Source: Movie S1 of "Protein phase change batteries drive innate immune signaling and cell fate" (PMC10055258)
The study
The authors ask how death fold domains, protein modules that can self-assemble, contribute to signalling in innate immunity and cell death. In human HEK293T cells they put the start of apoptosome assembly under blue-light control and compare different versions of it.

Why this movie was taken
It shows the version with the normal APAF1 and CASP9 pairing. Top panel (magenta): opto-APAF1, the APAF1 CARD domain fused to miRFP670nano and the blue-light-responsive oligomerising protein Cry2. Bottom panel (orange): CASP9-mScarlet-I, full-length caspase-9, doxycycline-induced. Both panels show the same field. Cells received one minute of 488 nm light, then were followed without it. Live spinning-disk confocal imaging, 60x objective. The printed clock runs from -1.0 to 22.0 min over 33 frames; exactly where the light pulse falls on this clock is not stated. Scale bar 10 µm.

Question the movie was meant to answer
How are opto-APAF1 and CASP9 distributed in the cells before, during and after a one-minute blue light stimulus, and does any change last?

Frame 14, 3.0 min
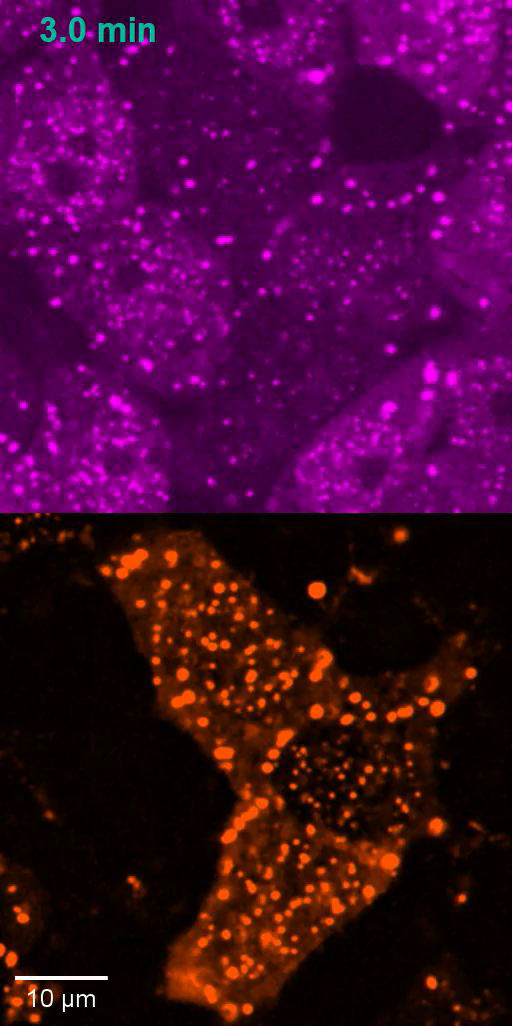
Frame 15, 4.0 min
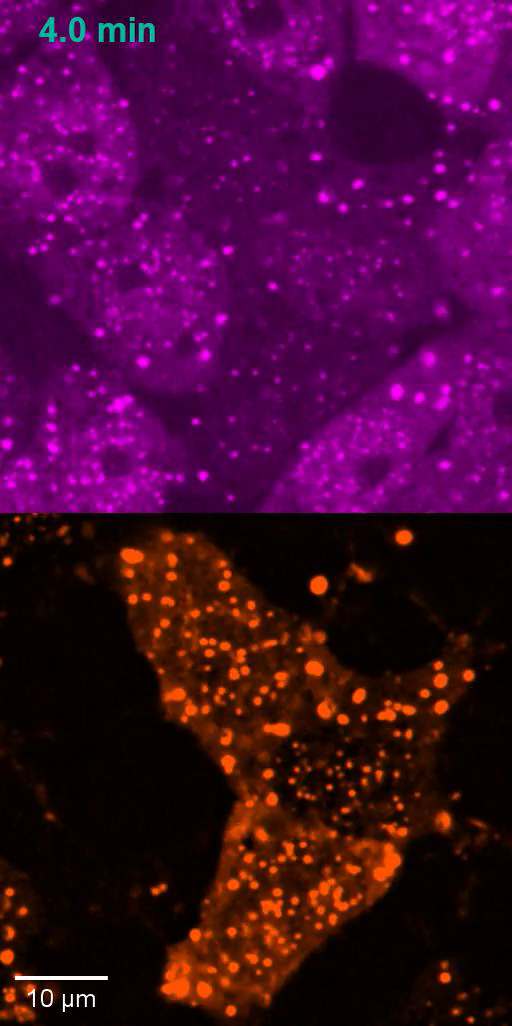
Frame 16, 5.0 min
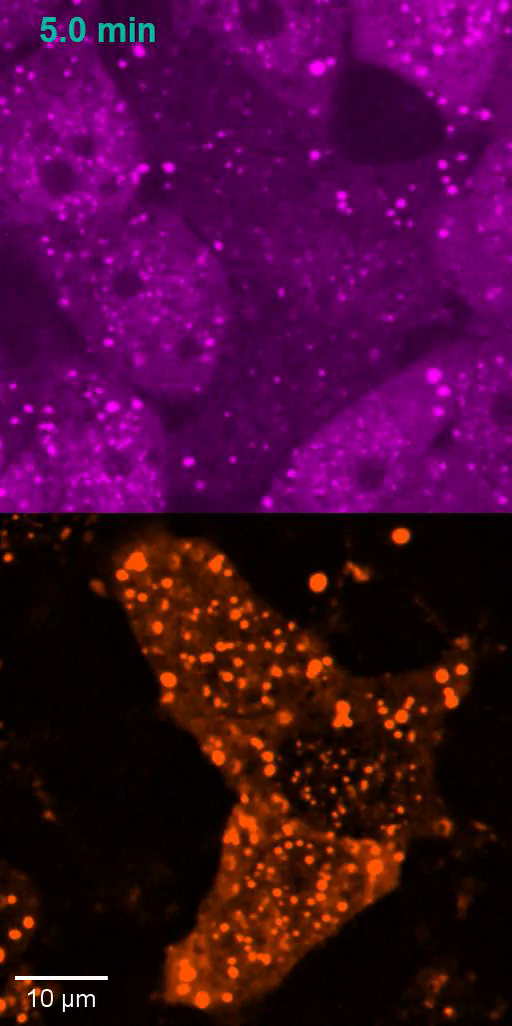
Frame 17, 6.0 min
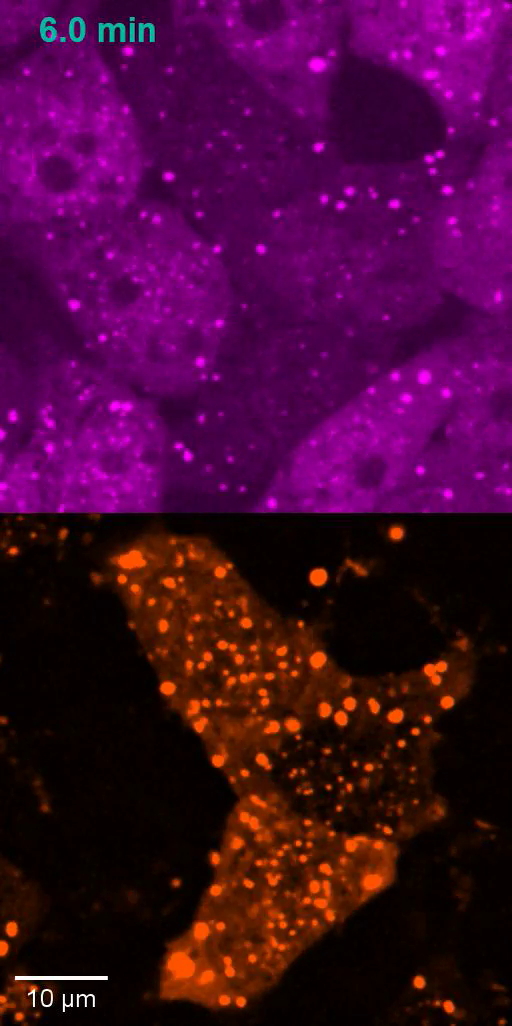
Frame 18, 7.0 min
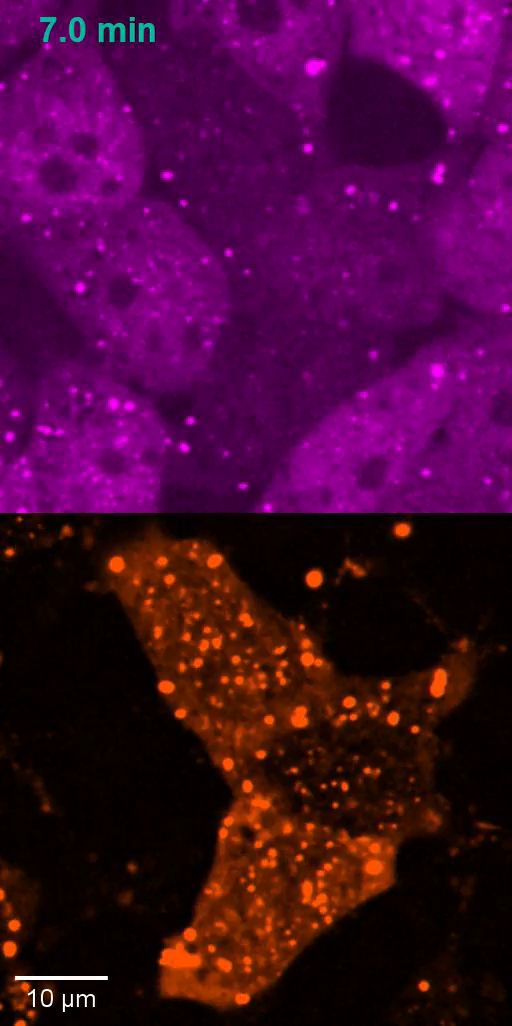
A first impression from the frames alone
CASP9 foci outlast their opto-APAF1 seed by minutes but do not perpetuate themselves. Frames and notes: opto-APAF1 foci lose half their contrast by about 4 to 6 min, while CASP9 foci do so at about 7 to 9.5 min and are mostly gone by 13 min. Established: Cry2 oligomers revert in the dark within minutes, and some CARD polymers keep growing once seeded. Inference: CARD contacts give CASP9 a short, leaky memory of the trigger, a middle state between passive following and self-templating. That would suit a proximity-activated caspase whose activity must stop when the platform goes. Residual seed at the foci is an equally good explanation of the delay.

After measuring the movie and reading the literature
Caspase-9 clusters fade minutes after their trigger
After a one-minute light pulse, caspase-9 clusters faded about one to three and a half minutes later than the light-made seeds that recruited them in the three cells measured; in the one cell clean enough to test, recruitment that levels off at high seed, plus a hold of well under a minute, describes the delay without a minutes-long caspase-9 memory.

When blue light clusters the APAF1 CARD, caspase-9 condenses onto the clusters within seconds. In the dark both disperse, caspase-9 later. The first reader proposed that caspase-9 keeps a short memory of its seed through CARD contacts.

The mechanism can be tested cleanly in only one of three cells. Orange brightens about 1.6-fold between frames 13 and 14, and afterwards about 4% of pixels are clipped in the top and bottom cells. Even in the clean nucleus, a purely static seed-to-client relation explains only part of the delay.

The delay itself is seen in 3 of 3 cells, marginally in one: 3.4, 3.4 and 1.0 min by bootstrap, shrinking to 2.4, 2.0 and 0.6 min on dimmer, less clipped pixels, where the last includes zero. Dilute CASP9 also recovers later than dilute APAF1.

A delay need not be memory. If few seeds suffice to draw in most of the caspase, caspase should rise early and fall late. In all three cells CASP9 reaches half-maximum 6-14 s before the seed. In the clean nucleus, CASP9 plotted against seed follows much the same concave curve during growth and decay, and seed is still measurable at CASP9 foci at 9 min. Against this, CASP9 sits above the curve at low seed: the static prediction is 1.4 min and 1.8 min (0.4-3.7) is left over. A simple binding model resolves much of the conflict. Saturation with a residence of 0.36 min (0.13-0.75) fits best; zero residence fits about twice as badly, 1.5 min four times. Small holds matter late because the seed is then scarce. The other two cells fit with no residence but need implausible brightness factors, so they decide nothing.

CASP9 does not visibly hold the seed together: seed half-loss is similar in three CASP9 cells and four regions without visible CASP9. The paper's seeding assay finds no CASP9CARD assembly (Fig. S5A).

My reading is saturating recruitment with exchange in under a minute. Whether that brief hold is ordinary unbinding or procaspase dimer avidity, known in vitro, is untested.

The observation is already plotted: Fig. 3C shows CASP9 halfway down near 9 min against 5 min for APAF1, though the text says only that assemblies dissolve. The same laboratory showed the strong form, BCL10 growing after its CARD9 seed dissolves. Movie S2 cannot test the lag because its seed persists. Unsaturated volumetric recording of normal and dimer-deficient CASP9 would decide.

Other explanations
1. Minutes-long hold by CASP9-CASP9 or CARD contacts (the reader's memory): about 10%. For: residual in the only clean nucleus (1 of 1); procaspase-9 homodimerisation raises avidity in vitro (PMC5123071). Against: fitted residence under 1 min; the published seeding assay in yeast shows CASP9CARD not assembling (Fig. S5A), although that assay used the CARD alone.
2. A short hold (about 0.1-0.8 min) by ordinary unbinding or dimer avidity, on top of saturation: fits the middle nucleus best; its cause is untested. It refines the best explanation more than it opposes it.
3. Clipping, gain step and detection alone: about 10%. Cannot account for the middle nucleus (almost unclipped) or the dilute pools, but may inflate the top and bottom lags: they drop to 2.0 and 0.6 min on dimmer pixels.
4. Bleaching or focus drift: about 5%. Orange totals hold to about 13 min; bleaching would shorten apparent CASP9 persistence, and correcting for it lengthens the dilute-pool lag.

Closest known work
Nearest: PMC10055258 (source, opened): Fig. 3C already plots CASP9 returning more slowly than APAF1. Left as new: only the analysis that most of the clean cell's delay needs no minutes-long memory.
PMC13012725 (eLife version, opened passages): same data; no mention of the client lag in the passages read.
PMC9342958 (opened): same laboratory, CARD9CARD-Cry2 seeding BCL10; seeds dissolve while BCL10 puncta keep elongating. Same: client outlives seed. Differs: BCL10 perpetuates itself, CASP9 fades.
PMC5123071 (opened): procaspase-9 homodimerisation raises avidity for the apoptosome; biochemistry, no live foci.
PMC7493894 (opened): model of cooperative procaspase-9 recruitment; no light seeds.
PMC5482817 (opened): CRY2clust forms clusters in seconds and reverses in the dark; no CARD client.

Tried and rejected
Raw contrast across frames 13-14: rejected for the orange brightness step. Decay amplitudes far below growth in the top and bottom cells: not used as evidence against memory, because of clipping and unknown gain. My earlier weight on zero residuals in those two cells: withdrawn, as their ranges are wide (-5.3 to 1.9; -2.1 to 1.8) and their fits need implausible gains. Single relaxation time for growth and decay (0.12 min in the middle nucleus): replaced by the binding model, because fast binding could hide slow unbinding. First bottom-cell mask overlapped a bright neighbour (channel correlation -0.18) and was replaced. Single foci were not tracked: 1 min intervals and motion make identities unsafe.

